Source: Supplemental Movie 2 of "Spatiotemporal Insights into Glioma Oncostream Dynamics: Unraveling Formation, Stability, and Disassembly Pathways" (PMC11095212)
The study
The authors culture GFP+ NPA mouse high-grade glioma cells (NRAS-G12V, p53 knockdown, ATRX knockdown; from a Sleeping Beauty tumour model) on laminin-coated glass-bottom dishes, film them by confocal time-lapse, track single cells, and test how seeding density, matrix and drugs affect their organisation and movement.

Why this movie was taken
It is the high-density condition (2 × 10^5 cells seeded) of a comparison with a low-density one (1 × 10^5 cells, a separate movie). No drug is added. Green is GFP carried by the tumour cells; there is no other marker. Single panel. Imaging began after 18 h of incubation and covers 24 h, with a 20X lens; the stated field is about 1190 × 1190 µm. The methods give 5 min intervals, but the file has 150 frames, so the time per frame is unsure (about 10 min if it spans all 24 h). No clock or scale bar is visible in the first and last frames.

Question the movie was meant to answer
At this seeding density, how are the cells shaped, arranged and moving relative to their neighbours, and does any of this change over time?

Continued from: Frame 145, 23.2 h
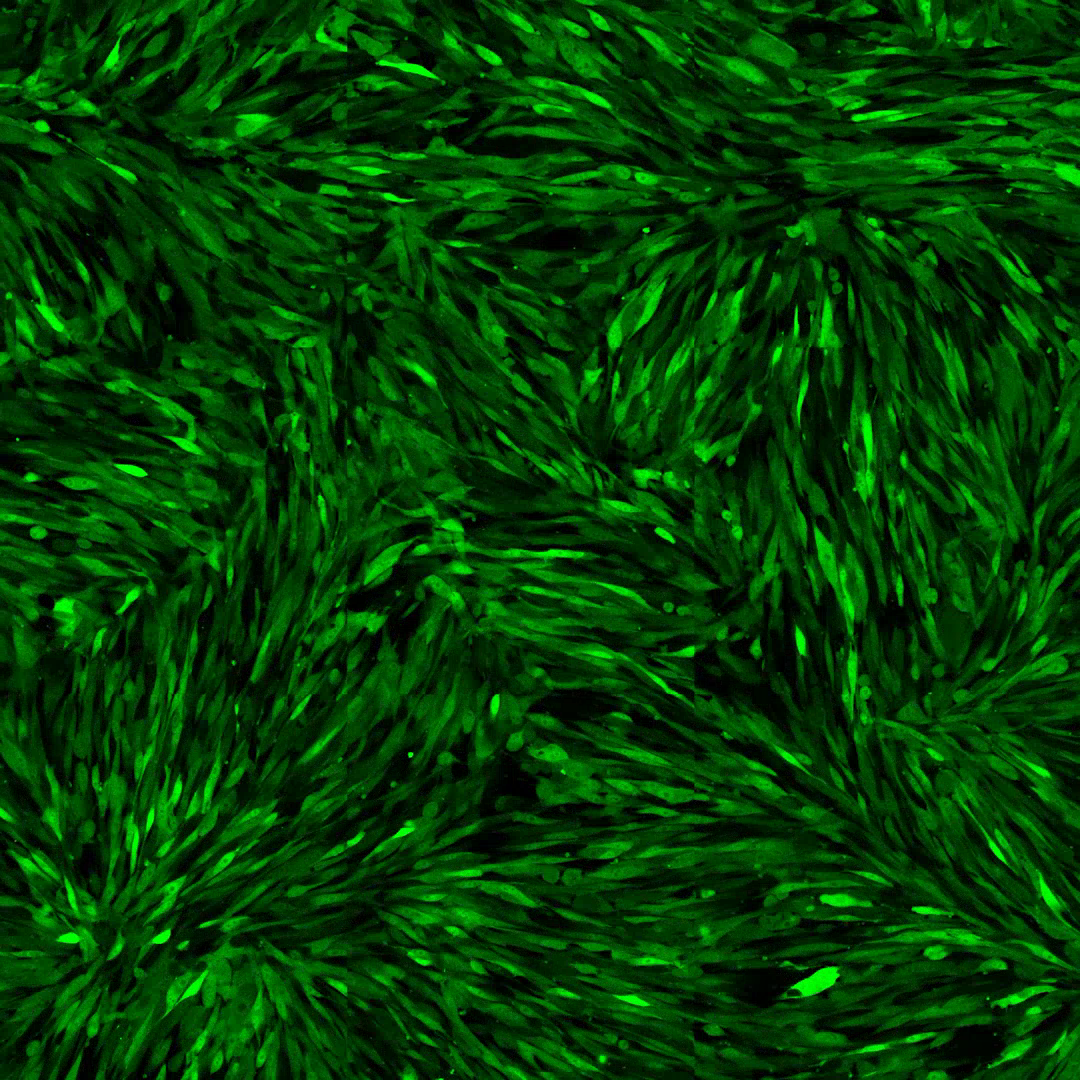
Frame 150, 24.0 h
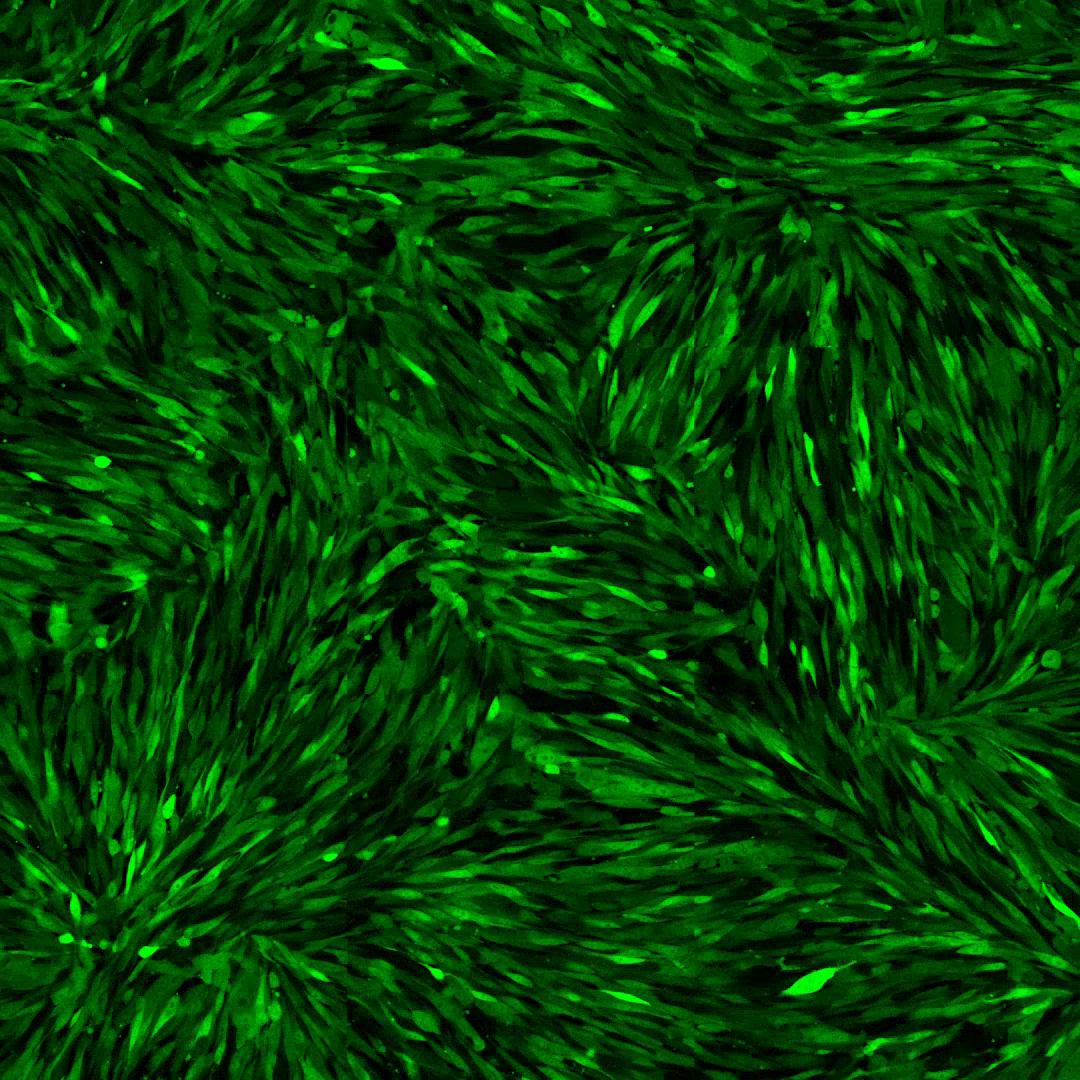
The glioma layer ends as a slowed nematic: cells still move, but about half as fast as in the first hours, and almost entirely along the local axis. Axes now stay correlated over about 180 µm, against 35 µm at the start, and the arch, its fan and the lower-left star hold position. Neighbours a cell or two apart head the same way and opposite ways about equally often, so the shared axis does not give a shared heading. That matches what earlier glioma work calls a stream, with aligned cells passing in both directions (PMC9232499). I see no single-heading stream or sustained rotation.

One compact bright cell travels about 65 µm obliquely from the shallow band toward the steep column, mostly before 23.7 h, and becomes rounder; it may be weakly attached and crawling over or between neighbours. The bright cell at lower right, by contrast, tapers into a spindle almost in place as the gap beside it fills. Divisions continue, one at far left by 23.5 h and one in the column by 23.7 h, both along their neighbours' axis.

Free space below the giants' site narrows, while gaps open at upper centre and on both flanks of the bright cell at left, which narrows, consistent with retraction. Bright compact bodies lie at the star's node; their fate is unresolved.

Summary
Densely packed GFP-labelled glioma cells crawl on laminin and turn small aligned patches into a few large, differently oriented domains while they slow down. At 0 h, spindles mixed with polygonal cells lie parallel over only about 35 µm. Until about 8 h this does not change: cells reshape quickly, gaps open and refill, and local order comes and goes, as when a small arch forms by 6.1 h and dissolves by 7.4 h. Alignment then rises steadily to 24.0 h, when axes stay correlated over about 180 µm, cells are more slender, GFP covers nearly all the area, and a coarse count of orientation defects has fallen from around a hundred to fewer than twenty. Tracked cells step about half as fast at the end as during 2–8 h (roughly 41 to 21 µm/h if frames are 10 min apart). Cells divide within the ordered layer, seen clearly from 11.3 h, and most daughter pairs lie along their neighbours' axis. Steric alignment, helped by filling of space and oriented division, could explain the growth of order; cell number was not counted. Adhesion, matrix remodelling and signalling were not visible. One compact cell probably dies near 17 h.

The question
Shape and arrangement are answered clearly: mixed spindles and polygons in small patches (0.0, 5.6 h) become mostly slender spindles aligned over hundreds of micrometres (16.1, 24.0 h), with axes meeting at persistent junctions. Movement is partly answered. Early cells move fast and only weakly along their neighbours' axis; late cells move slowly and mainly along it, but neighbours within about 75 µm head the same and opposite ways about equally often. There is no field-wide flow or sustained rotation. In tumour slices such two-way motion along an axis is called a stream, as opposed to a one-way flock (PMC9232499). Only bright cells could be tracked, so narrow lanes remain possible. In the authors' low-density movie alignment does not rise over its 150 frames, which fits a density effect, but it is one movie each. Absolute speeds depend on the uncertain frame interval.

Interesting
1. Domains meet at long-lived orientation defects: a comet-like (+1/2) fan under the arch, almost fixed from 14 h, and a lower-left star that behaves like two nearby comets. Round bodies on the star's flank at 20.9 h were dividing cells, so crowding-out need not be invoked. In glioma cultures order rises as defects become fewer, and cell death is raised at −1/2 defects and lowered at comet heads (PMC12247727); here one death happened where three domains meet, too few to test this. A caspase reporter with defect mapping would.

2. Order and speed change in opposite directions. In other glioblastoma layers speed falls as density rises, but lines with liquid-crystal order keep more of their motility (PMC13287651). Whether slowing permits order here, or crowding causes both, is open; tracking all nuclei, with integrin or myosin inhibition, would test it.

3. Very large cells are not fixed obstacles. The left giant creeps about 100 µm by 8.5 h and more than 100 µm sideways between 11 and 13.5 h, while the right one holds its site for about 5 h before drifting. A large cell near the latter's path shows two nuclear outlines at 17–19 h; whether it is the same cell, and truly binucleate, is unproven. Nuclear labelling and DNA-content measurement would tell.

